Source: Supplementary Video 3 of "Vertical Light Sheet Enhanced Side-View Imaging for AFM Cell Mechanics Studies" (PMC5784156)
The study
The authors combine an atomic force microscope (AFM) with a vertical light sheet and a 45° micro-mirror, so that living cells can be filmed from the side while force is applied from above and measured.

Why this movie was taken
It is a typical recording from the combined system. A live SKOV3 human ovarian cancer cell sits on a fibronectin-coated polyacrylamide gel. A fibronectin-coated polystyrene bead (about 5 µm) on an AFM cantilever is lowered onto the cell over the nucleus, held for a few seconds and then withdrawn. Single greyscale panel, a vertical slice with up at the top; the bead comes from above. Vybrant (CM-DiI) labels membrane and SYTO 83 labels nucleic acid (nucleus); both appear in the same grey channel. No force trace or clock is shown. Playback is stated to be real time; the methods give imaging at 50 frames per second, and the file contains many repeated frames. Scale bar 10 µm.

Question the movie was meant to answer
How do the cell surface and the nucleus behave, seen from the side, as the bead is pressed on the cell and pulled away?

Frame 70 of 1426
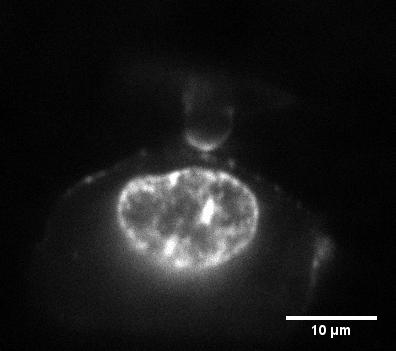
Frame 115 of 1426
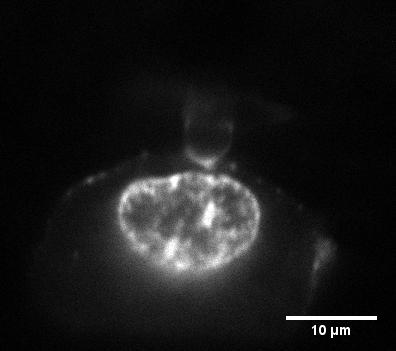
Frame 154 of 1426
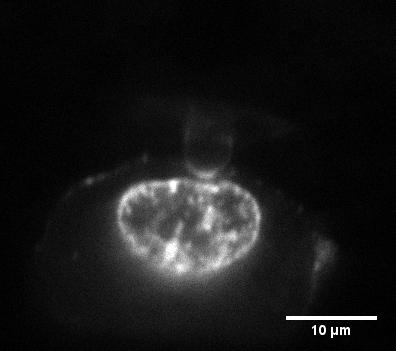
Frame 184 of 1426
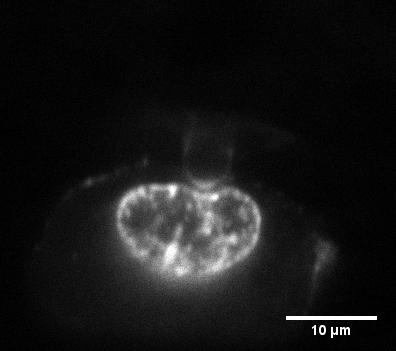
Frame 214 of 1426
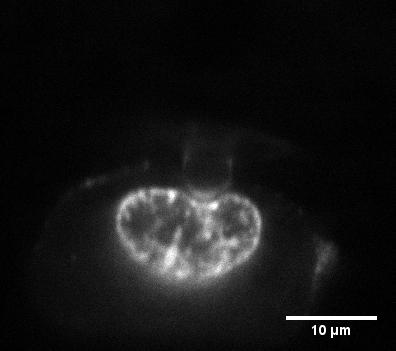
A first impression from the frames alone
The imaged chromatin pattern lags the nuclear outline and resets only around detachment. Seen: an oblique streak above the lower clump is absent at 1–70, faint at 82 and clear by 115–123, before the nucleus is strongly indented. It persists through the hold and is still present at 892, when the roof is back at its unloaded height. It remains, fading, at 955–973 while the nucleus is pulled above rest, and is almost gone at 976–978. The bright cluster in the lower half follows a similar course. At the same outline height, the interior therefore looks different on loading and unloading. Inference: the nucleus or its chromatin is shifted or rotated through the light sheet by contact and held there while the bead is attached. Alternatively, internal strain relaxes more slowly than the envelope. Earlier notes treated this as simple reversibility with no visible lag.

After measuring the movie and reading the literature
Nucleus interior resets when the bead detaches
In one filmed cancer cell, the pattern seen inside the nucleus changed when a sticky bead touched the cell, stayed changed after the nucleus had returned to its resting height, and came back almost to normal in about a dozen video frames as the bead let go; whether the nucleus moved sideways through the imaged slice or its contents were strained could not be tested.

The cause cannot be settled here: no neighbouring planes and no force trace exist for this cell, and the finding rests on one event in one cell (1 of 1 full cycle). In the two half-cycle movies nothing comparable is seen (0 of 2).

What is seen is firm. A fibronectin-coated bead presses on a cell above its nucleus, waits and is pulled away. I aligned the lower nucleus in each frame and compared its texture with rest. At the same roof height the match is 0.994 on loading and 0.928 on unloading. At the same bead height it is 0.992 against 0.924 with the bead still attached. The change begins between frames 109 and 133, soon after contact, while the roof moves about 3 pixels. It is steady in the hold, recovers by about 40%, then stays flat from about 830 to 967. Most of the remainder disappears between 967 and 979, in the frames in which the roof drops. The oblique streak has lost most of its excess contrast before that, from 2.14 to 1.47, so 'resets only around detachment' is overstated.

Bleaching and blur do not explain it: the pattern returns, and a late reference gives the same step. Slow relaxation fits poorly, because nothing recovers for over a hundred frames and then most does in about twelve. Attachment fits: strands join bead and cell until 973 and are gone at 976.

Whether the bead moved the nucleus across the slice or strained its chromatin is untested. I favour another slice, at about 60%. A streak appears and a clump dims with nearly the same outline, and moderate warping joins hold to unloading (0.987) better than rest to unloading (0.975; ceiling with bleached frames 0.988). The sheet is about 0.9 µm thick. Several results speak against me. Warping recovers much of the difference. Early-contact frames warp equally well to both patterns. The bead shows no sideways snap. Left roof and right flank membrane show no loop, while the faint left flank shows a weak one, so it is not certain that the nucleus alone moved.

The source paper, the nearest one opened, reports intranuclear motion at the last ruptures and reversibility. What is left as new is the loop in this single cell. Its use is mainly as a caution: a single side-view plane may mix sideways nuclear motion with chromatin deformation. A fast stack around contact and detachment would decide.

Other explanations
1. Real in-plane chromatin strain held by the bead (about 28%). For: nucleus stretched ~5% while pulled; warping recovers much of the difference; the reset coincides with the shape change at detachment. Against: rest and unloading match worse after warping than hold and unloading.

2. Slow relaxation independent of attachment (about 4%). Against: NCC goes 0.934 to 0.928 over about 830-967 and then recovers most of the deficit in about 12 frames.

3. Bleaching, haze, focus or compression (about 3%). Nuclear mean falls about 136 to 91, but the pattern returns; a late, equally bleached reference gives the same step (0.917 to 0.979); scale bar above 0.9997; blur test a check. The residual loss after detachment is probably partly this.

4. Bead shading or lensing (about 2%). At equal bead height the texture differs (0.992 vs 0.924).

5. Whole-cell or stage shift (about 3%). Left roof and right flank recover during unloading without the loop. Counter-evidence: the faint left flank does keep a history (rest NCC 0.84 at 943, 0.88 at 1015; contact reference 0.93 to 0.90), although it is noisy; some cell-wide displacement is not excluded.

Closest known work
PMC5784156 (opened; source, nearest): nuclear and intranuclear motion at the final adhesion ruptures, and overall reversibility. New here: in one full cycle, the imaged interior depends on attachment and not on roof or bead height alone.
PMC7234992 (opened, keyword passages only): volumetric successor of the instrument, able to settle the slice question; no such loop in those passages.
Not opened, search extract only: PMC10786458 (heat-driven chromatin displacement with unchanged outline, highly reversible; no bead or release); PMC6453879 (non-axisymmetric membrane and cytoskeleton deformation under a spherical AFM tip; no nuclear texture in the extract); PMC3526782 (AFM pulling on fibronectin beads, zyxin).

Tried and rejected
Mean nuclear brightness as evidence of a fresh, unbleached slice: changes with height and haze, not decisive. Weakly constrained warping: flow up to 61 px, meaningless. Bead sideways snap as support: looked for, not found. Whole-cell shift: two membrane regions show no loop, the faint left flank does, weakly. Low image quality as the reason movies 4 and 5 lack the effect: blur does not hide it in the main movie; noise was not matched. Movie 2 as neighbouring planes: another cell.

